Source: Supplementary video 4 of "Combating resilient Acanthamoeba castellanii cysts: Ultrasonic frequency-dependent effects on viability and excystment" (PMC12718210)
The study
The authors expose cysts of the free-living amoeba A. castellanii in water to low-frequency (20 kHz) or high-frequency (500 kHz) ultrasound, then count them, image them and test excystment (return to the motile trophozoite form) in growth medium.

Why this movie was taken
It belongs to a set of five: untreated, 20 or 90 min low frequency, and 20 min high frequency with or without a radical scavenger. The caption gives no condition. The frame count fits the low-frequency setup, so this is probably cysts treated for 90 min at 20 kHz, but this is unsure; order of mention in the text would instead give 20 min high frequency. Single grey-level transmitted-light view, no fluorescent marker, 40x objective. The starting suspension mixed mature cysts (double-layered) and immature or pseudocysts (single-layered). Low-frequency samples were filmed in PYG medium at room temperature, about 1,800 images over 16 h. The printed clock runs 00:00 to 29:31 "min", which does not match 16 h and may count frames. No scale bar.

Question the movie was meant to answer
What do the cysts do in growth medium after ultrasound treatment, and do trophozoites appear?

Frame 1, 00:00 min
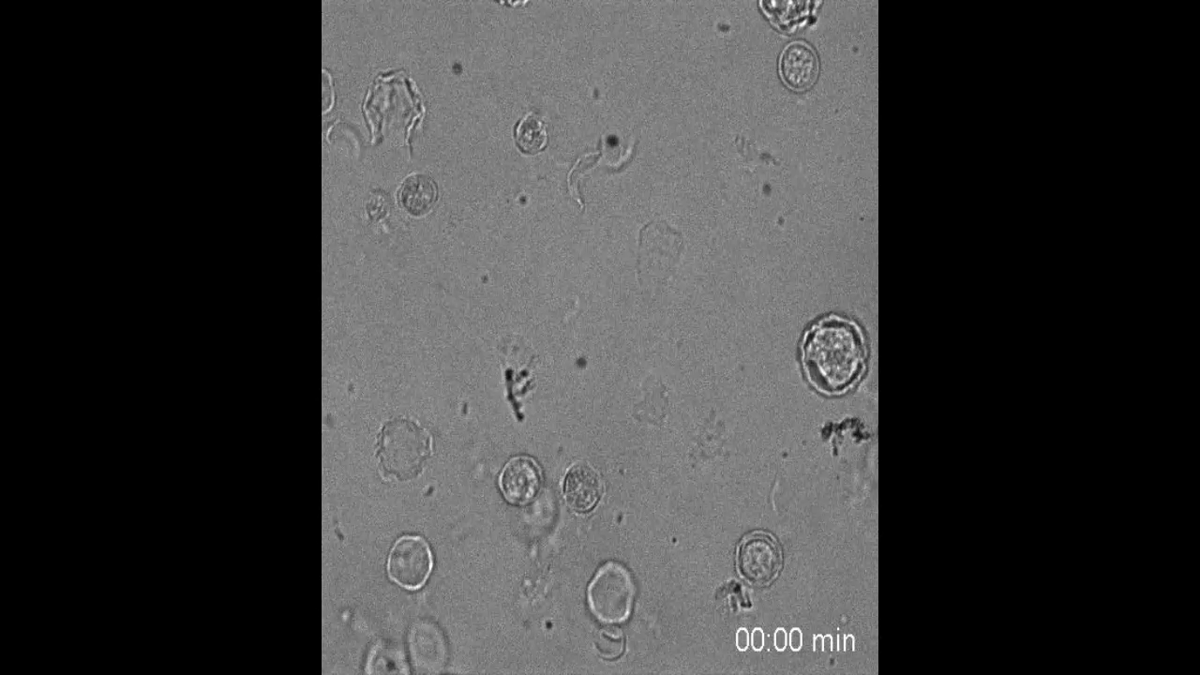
Acanthamoeba castellanii survives hard conditions as a cyst, a dormant amoeba with low metabolism inside a protective wall. In mature cysts, a wrinkled ectocyst surrounds a cellulose-rich endocyst, and the two meet at plugged pores called ostioles. In nutrient medium a living cyst can reactivate, open an ostiole and crawl out as a trophozoite, usually over many hours to days, leaving an empty wall. The experiment asks which cells can still do this after ultrasound, whose collapsing cavitation bubbles can tear walls and membranes.

At the start the population is mixed and heavily damaged. The largest cyst keeps a granular cell body inside a rippled outer wall, with gaps between the two, and several smaller rounded cells also retain granular cytoplasm within one or two wall layers. Other walls look almost empty, one is torn wide open, and curved strips and faint, crumpled outlines are probably wall fragments or ghosts of lysed cells. This fits mechanical breakage, but one frame cannot exclude shells left by earlier excystment. Retained contents do not prove viability either, since a dead cyst can stay intact. No cell shows the spread body or spiny acanthopodia of a trophozoite. The small dark clumps could be cell debris or bacteria.

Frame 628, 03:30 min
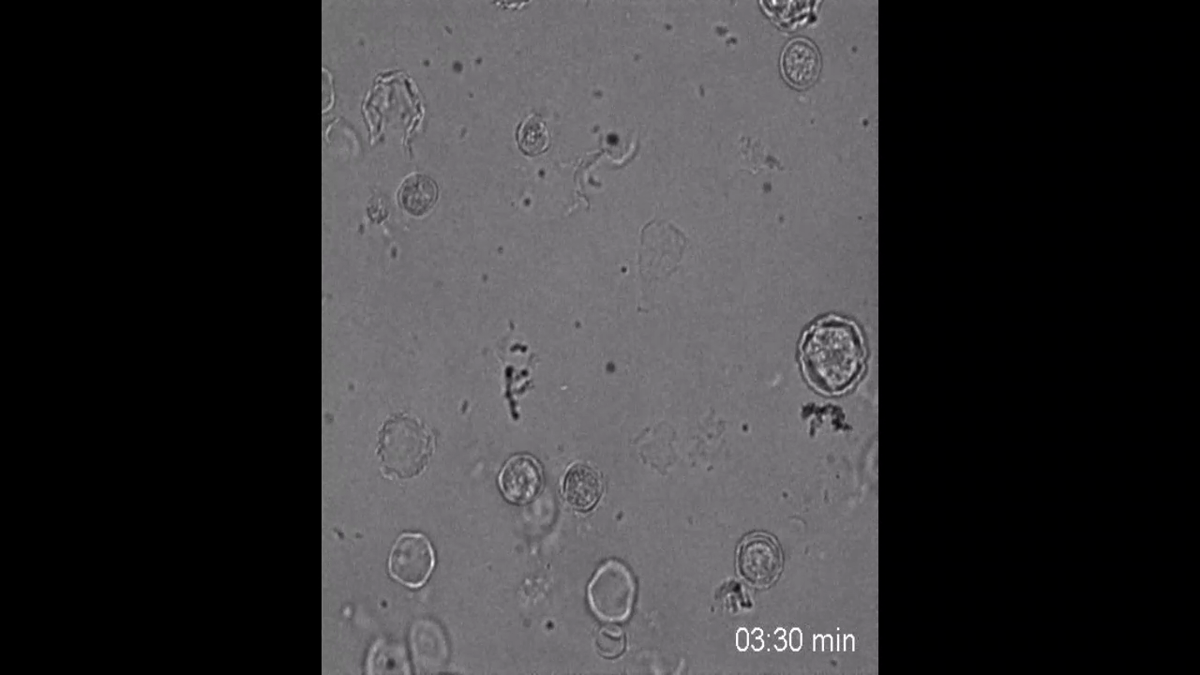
The cysts stay dormant or dead over this interval: none opens its wall, swells or releases an amoeba. The large wrinkled cyst keeps the same granular body and the same gaps beneath its ectocyst, and the smaller rounded cells keep their contents and outlines. If the clock counts one image per second-unit, about two hours have passed. That is early for excystment, so this stillness cannot yet separate dead cysts from living ones that are still reactivating. The torn and empty walls also keep their shapes, so the damage was already done and is not visibly progressing.

What changes is the material around them. The clump below the large cyst turns, comes up against its wall, then moves off again, which looks like passive drift rather than capture by the amoeba. Small dark particles, some short and rod-like, become more numerous. They could be debris settling into focus, or bacteria multiplying in the rich medium; their shape alone cannot decide.

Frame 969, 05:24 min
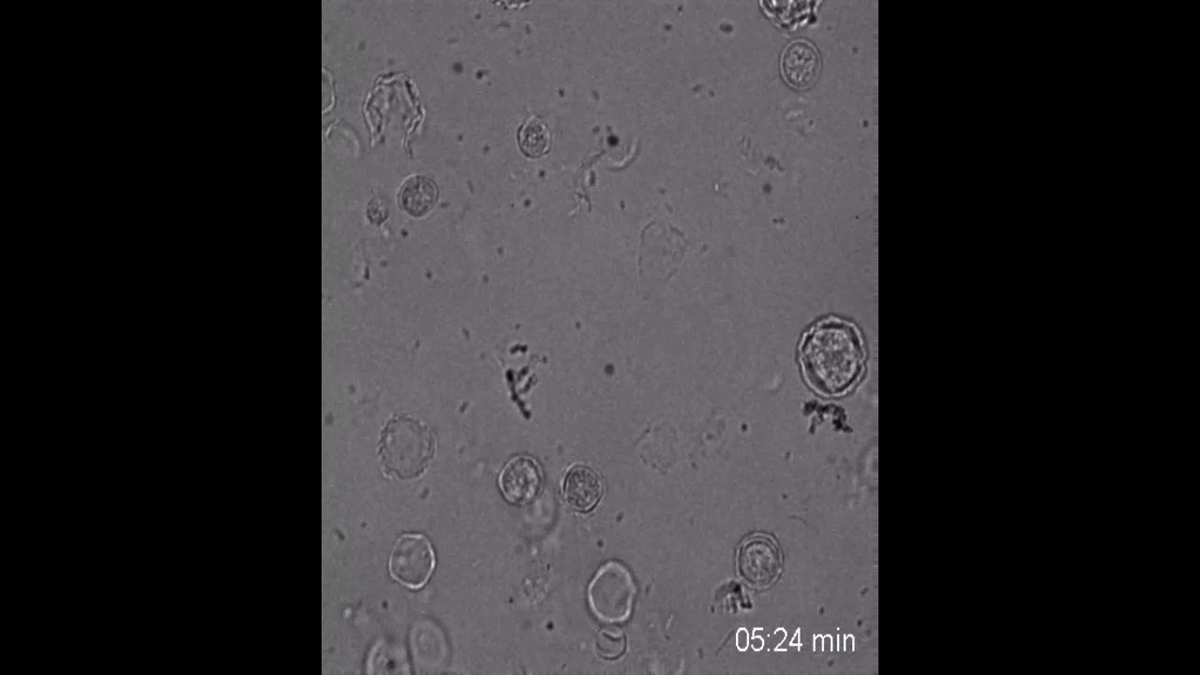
The intact cysts still show no sign of excystment, nearly three hours into the recording if each clock second is one image. In other work, a reactivating *Acanthamoeba* typically regains contractile-vacuole activity and shifts within its wall before squeezing out through an ostiole. Here the granular bodies of the large wrinkled cyst and the smaller double-walled cyst keep their texture, size and seating, and no clear vacuole appears, though a pulsing one could be missed at this sampling. Dormancy, slow reactivation and death all remain possible.

The empty and torn walls also hold their shape, as expected of cellulose-rich material that outlasts the cell.

The movement is again outside the cysts. Slender rods, one much longer than the others, appear near the cysts and are gone or elsewhere later. They are probably bacteria or loose debris passing through focus. The clump beneath the large cyst again only shifts and rotates against a still wall, supporting passive drift.

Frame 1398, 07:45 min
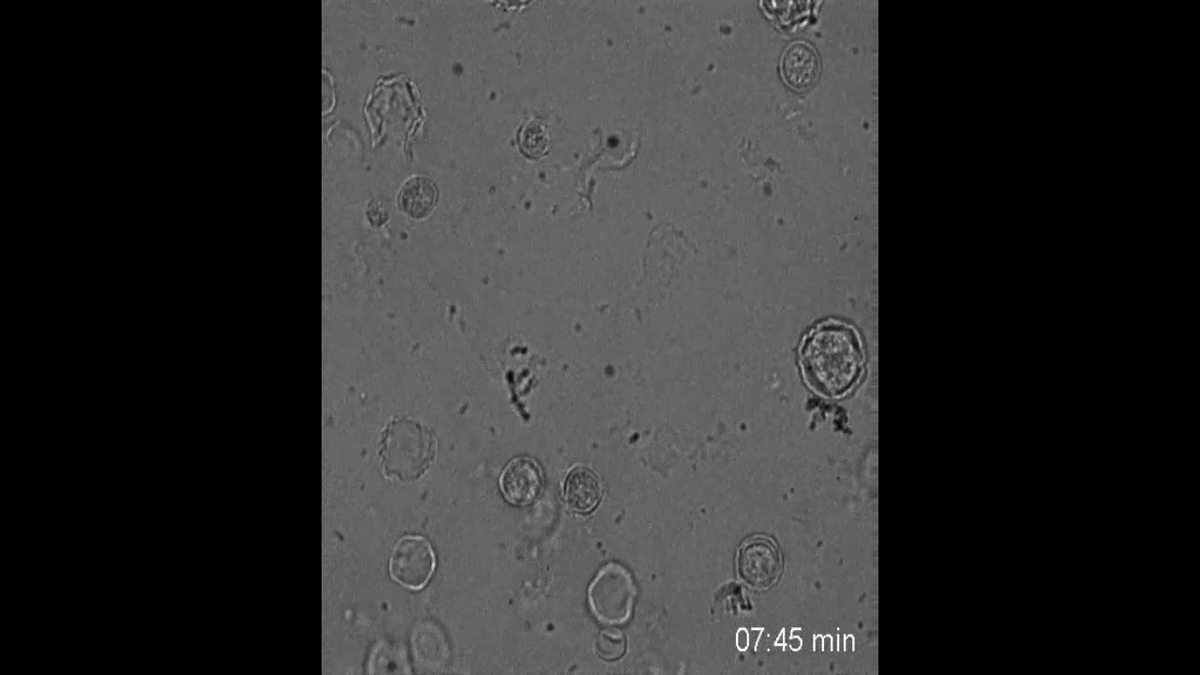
The cysts that still hold cytoplasm remain closed and do not begin excystment, now about four hours in if each clock second is one image. The large wrinkled cyst and the double-walled cyst keep the same granular body, the same gap beneath the outer wall and no visible opening at an ostiole. This still falls within the lag that living cysts can need, so dormancy and death remain unresolved.

The faint, crumpled outline in mid-field shifts slightly and looks less complete, while thick empty walls nearby hold their shape. It is probably a thin, loosely attached ghost moving or tilting out of focus; real disintegration is possible but not shown.

A compact dark particle arrives beside another ghost, then turns and stays there, so it has probably settled or stuck. Other short rods and specks come and go without clearly accumulating, which gives no added support to bacterial growth. No trophozoite has appeared to feed on them.

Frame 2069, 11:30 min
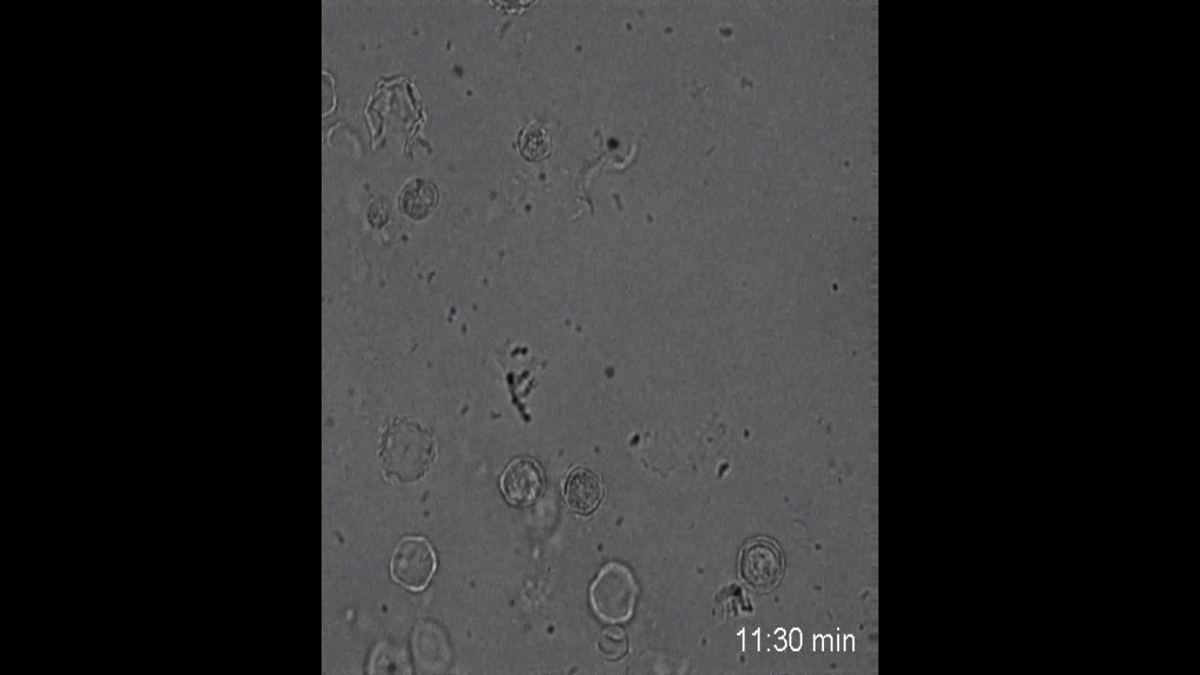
A living trophozoite now works through the right of the field and carries cysts away. By 08:12 to 08:15 (about four and a half hours in if each clock second is one image) a granular lobe, then a thin spread pseudopod, reaches out from beneath the large wrinkled cyst to the clump as that cyst slides outward, still closed. From 08:36 the amoeba re-enters, and by 08:45 it is three linked bodies: two broad, spread ends that crawl in different directions, and a small vacuolated body between them on thin, straight strands. At 08:57 the chain spans about five diameters of the large cyst. It could be daughters still joined after incomplete division, or one cell stretched between adhesions; without a nuclear stain neither can be chosen.

The strands sweep the faint mid-field ghost aside. One end then passes the small cyst at the upper edge, and by 09:06 this cyst and a wrinkled cyst from beyond the edge lie against a rounded-up granular body, with a thread running to the large cyst. All have left the field by 09:12, with the clump and most of the ghost, while cysts on the far side stay put. The amoeba therefore hauled them off by traction and adhesion; none opened. It came from outside the field, so its origin is unknown. The remaining cysts stay closed through 11:30.

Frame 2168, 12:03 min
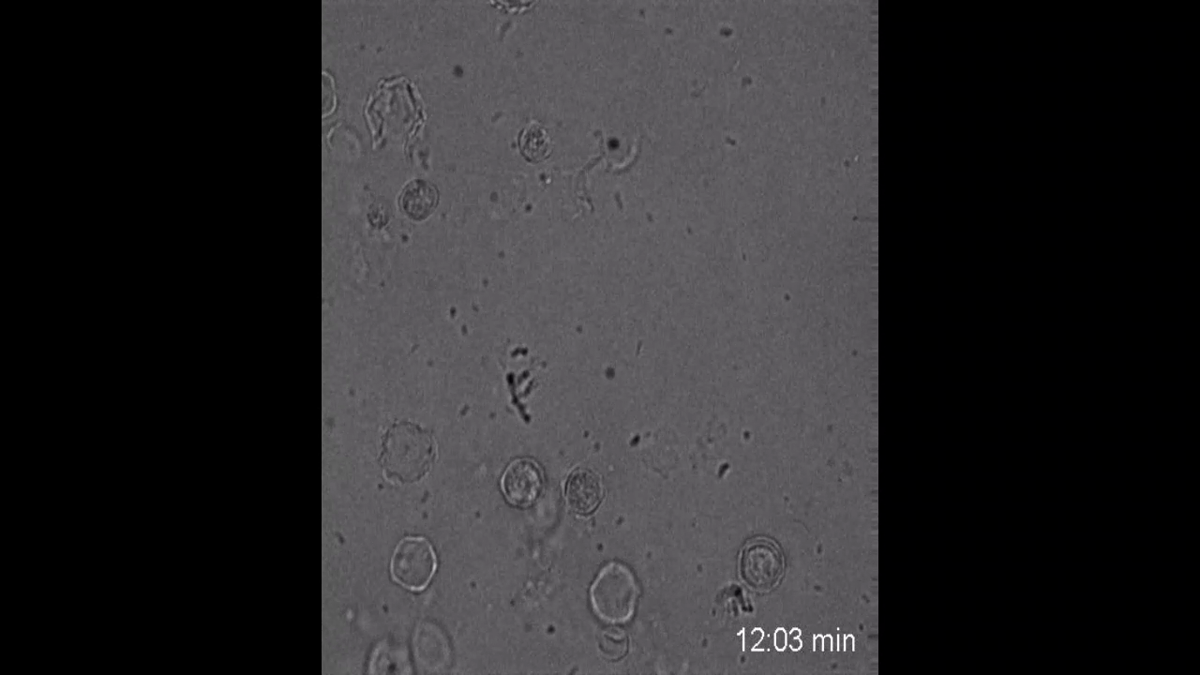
The cysts remain dormant or dead. None opens, swells or releases an amoeba over this short interval, roughly 18 minutes if each clock second is one image, now a little over six hours in. The double-walled cyst and the smaller granular cysts keep the same contents and wall spacing. No trophozoite re-enters the area cleared earlier, so the active amoeba has not come back to graze here, and its passage was not followed by visible excystment nearby.

The clearest movement is beside the free end of the torn wall, where a flexible rod swings, bends into a hook, straightens and folds back. It is separate from the wall: the wall's own thin tail keeps its shape and place while the rod lies nearly a cyst diameter away at 11:57 and is close again by 12:03. It is probably a bacterium or short chain, or a fibre of debris, tumbling by thermal motion or flow, and perhaps the same piece throughout. The torn wall itself is therefore not breaking down further. Small rods and specks elsewhere change places without clearly multiplying.

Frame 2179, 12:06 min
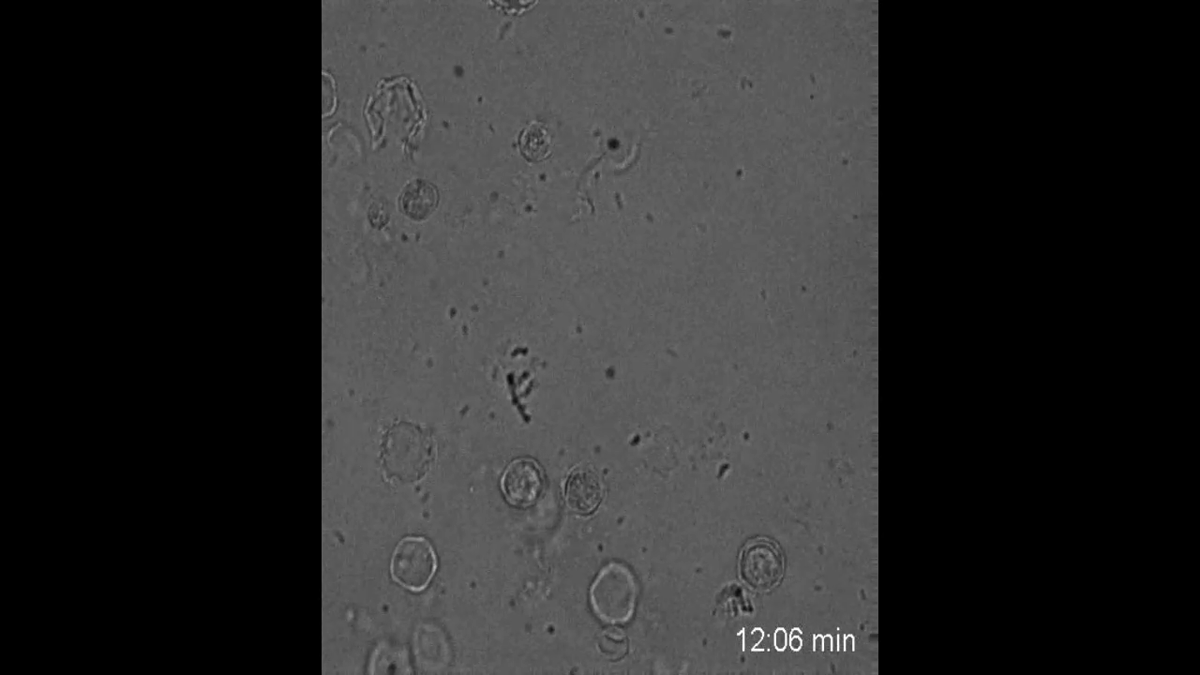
The amoebae show no visible change over this very short interval, about a minute and a half if each clock second is one image. Every remaining cyst stays closed, and the double-walled cyst keeps its wall spacing. The granules in the rounded cyst near the torn wall look slightly rearranged, but the difference is too small to separate cytoplasmic movement from a slight focus change, so it is not evidence of reactivation. No trophozoite is in view.

The small particles fall into two groups. Some specks, the dark clumps and the particle lodged at the ghost stay in place, so they are probably stuck or settled. Others disappear or turn up elsewhere, as expected of suspended debris or bacteria moving by diffusion, flow or swimming; two frames cannot tell which. The flexible rod beside the torn wall now lies across the wall's free end, while the wall itself holds its shape.

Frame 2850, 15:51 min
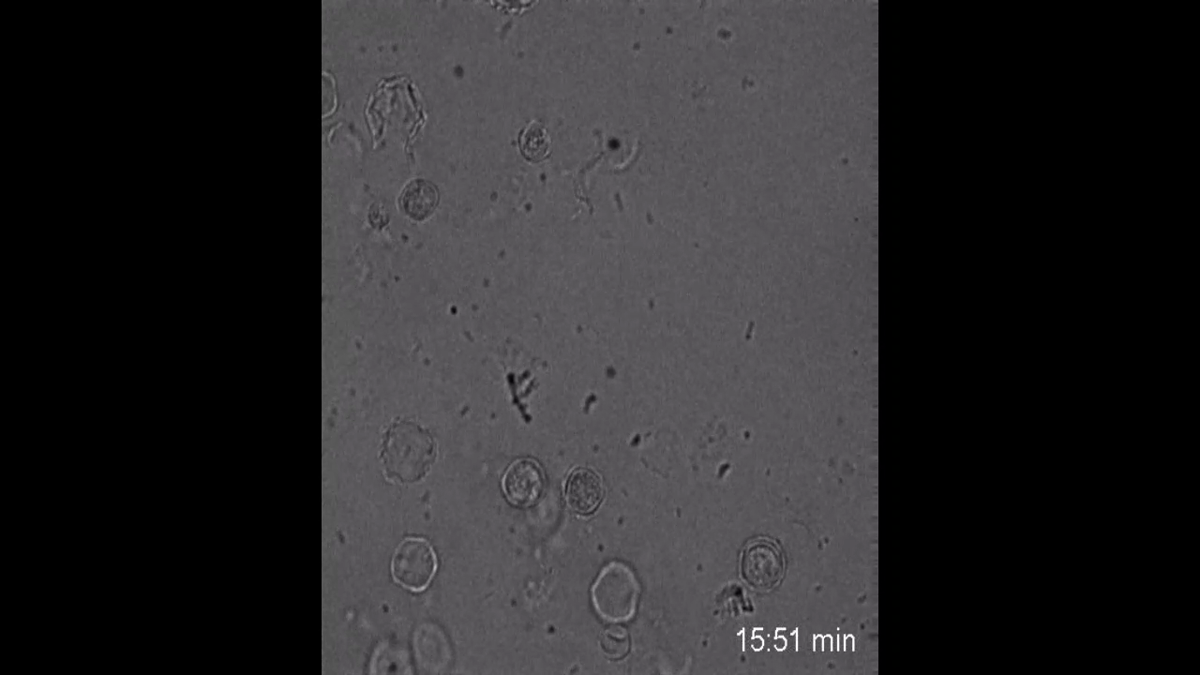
The cysts still do not excyst, now about eight and a half hours in if each clock second is one image, and roughly two hours after the last view. The double-walled cyst keeps its granular body and wall spacing, and the rounded cysts stay closed. One of the paired cysts near the centre shows a crisper wall and granules, but a slight focus change or tilt explains that as well as reactivation would. No trophozoite returns. The longer this stillness lasts, the more it favours deep dormancy or death, though excystment can take a day or more.

The clearest event is at the dark clump: the short, constricted piece above it tilts, swings back, then comes loose by 15:12. A similar piece lies to the right at 15:51, probably the same one drifting away. It could be a pair of bacteria or debris. A rod also rests briefly against the upper cyst, then leaves. Particle numbers do not clearly rise, which argues against rapid bacterial growth here.

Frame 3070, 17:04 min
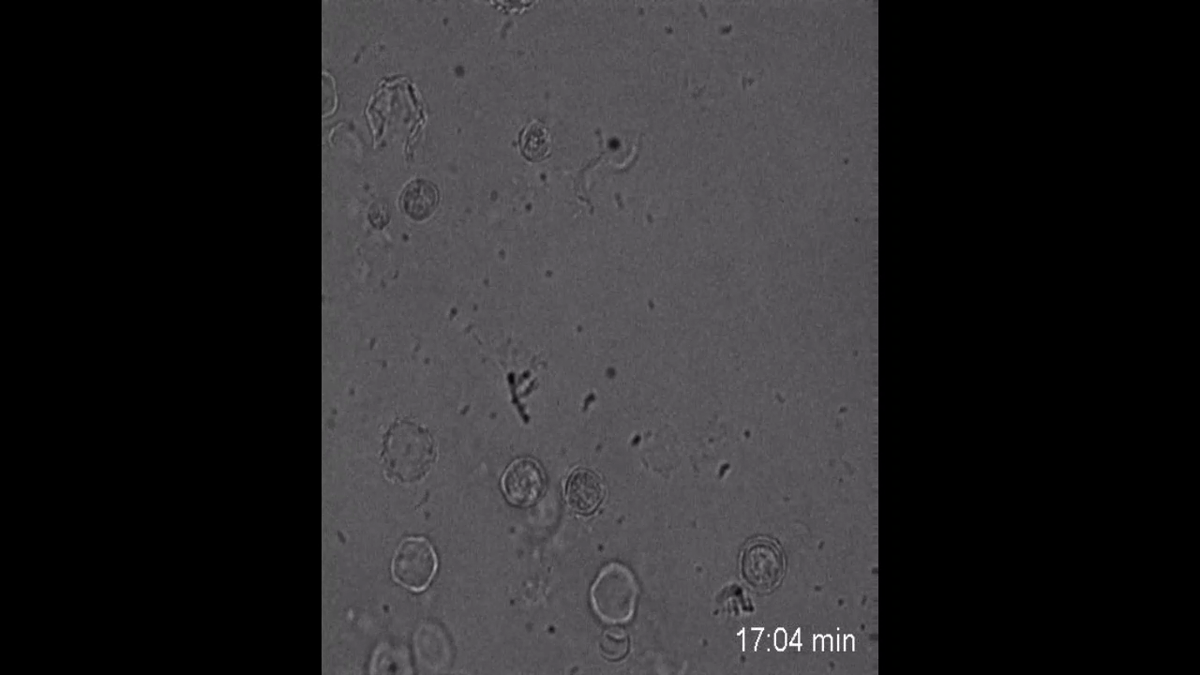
The cysts stay dormant or dead through this interval, roughly 40 minutes if each clock second is one image, bringing the total to a little over nine hours. The double-walled cyst, the paired granular cysts and the rounded cysts near the torn wall keep their contents and closed walls, and no trophozoite enters. The crisper wall noted earlier on one paired cyst has led to no swelling or opening, which weakens reactivation as its cause.

The small bodies around them behave as if tethered. A dark dot above the clump stays compact until 16:52, then looks longer and fainter at 17:04 in the same place. It is probably a rod held at one end that tipped over, either a bacterium or debris. The constricted piece beside the clump only rocks in place, so it is stuck, not drifting away as I suggested. Free rods still come and go without obvious multiplication.

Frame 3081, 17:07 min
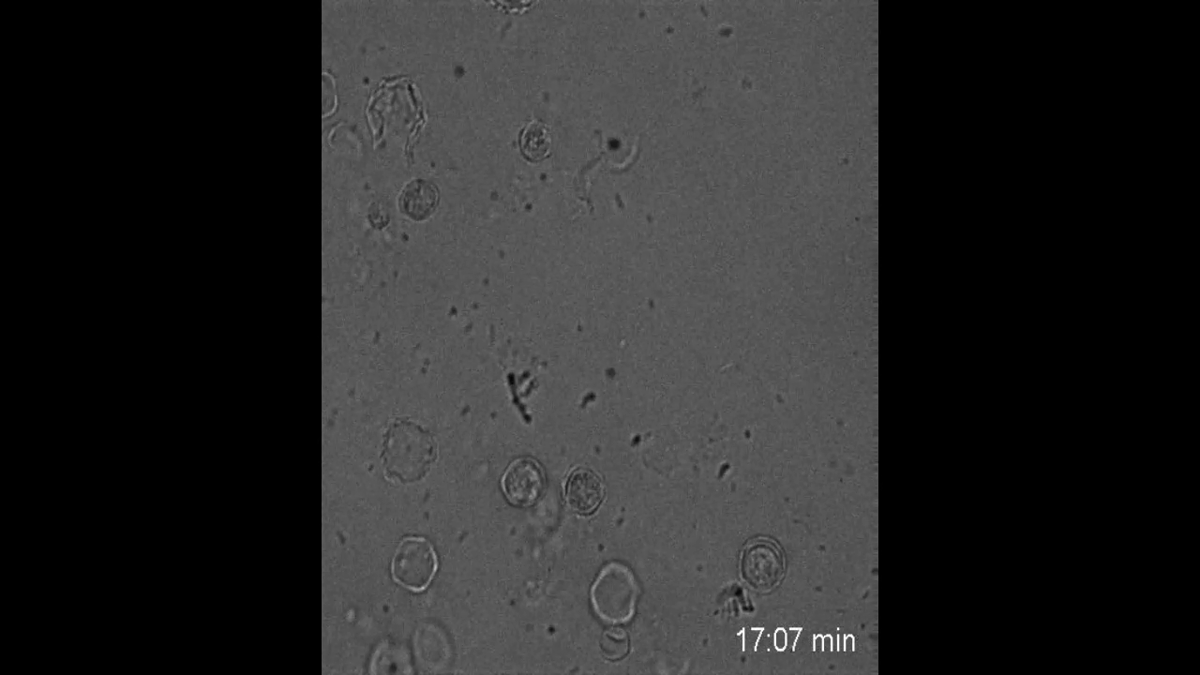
The amoebae show no visible change over this very short step, about a minute and a half if each clock second is one image. The paired granular cysts, the double-walled cyst and the rounded cysts near the torn wall stay closed with the same contents and wall spacing, and no trophozoite enters. The ragged-edged ghost and the empty walls also hold their outlines. So brief an interval says nothing new about whether the closed cysts are dormant or dead.

Only the small bodies outside the cysts move. The constricted piece beside the branched dark clump tilts slightly without leaving its place, which again suggests it is attached. In contrast, the slender rod below the ragged ghost is no longer seen in the same form, and a faint upright rod now lies above the clump. These are probably suspended bacteria or debris moving through focus; two frames cannot distinguish swimming from diffusion or flow.

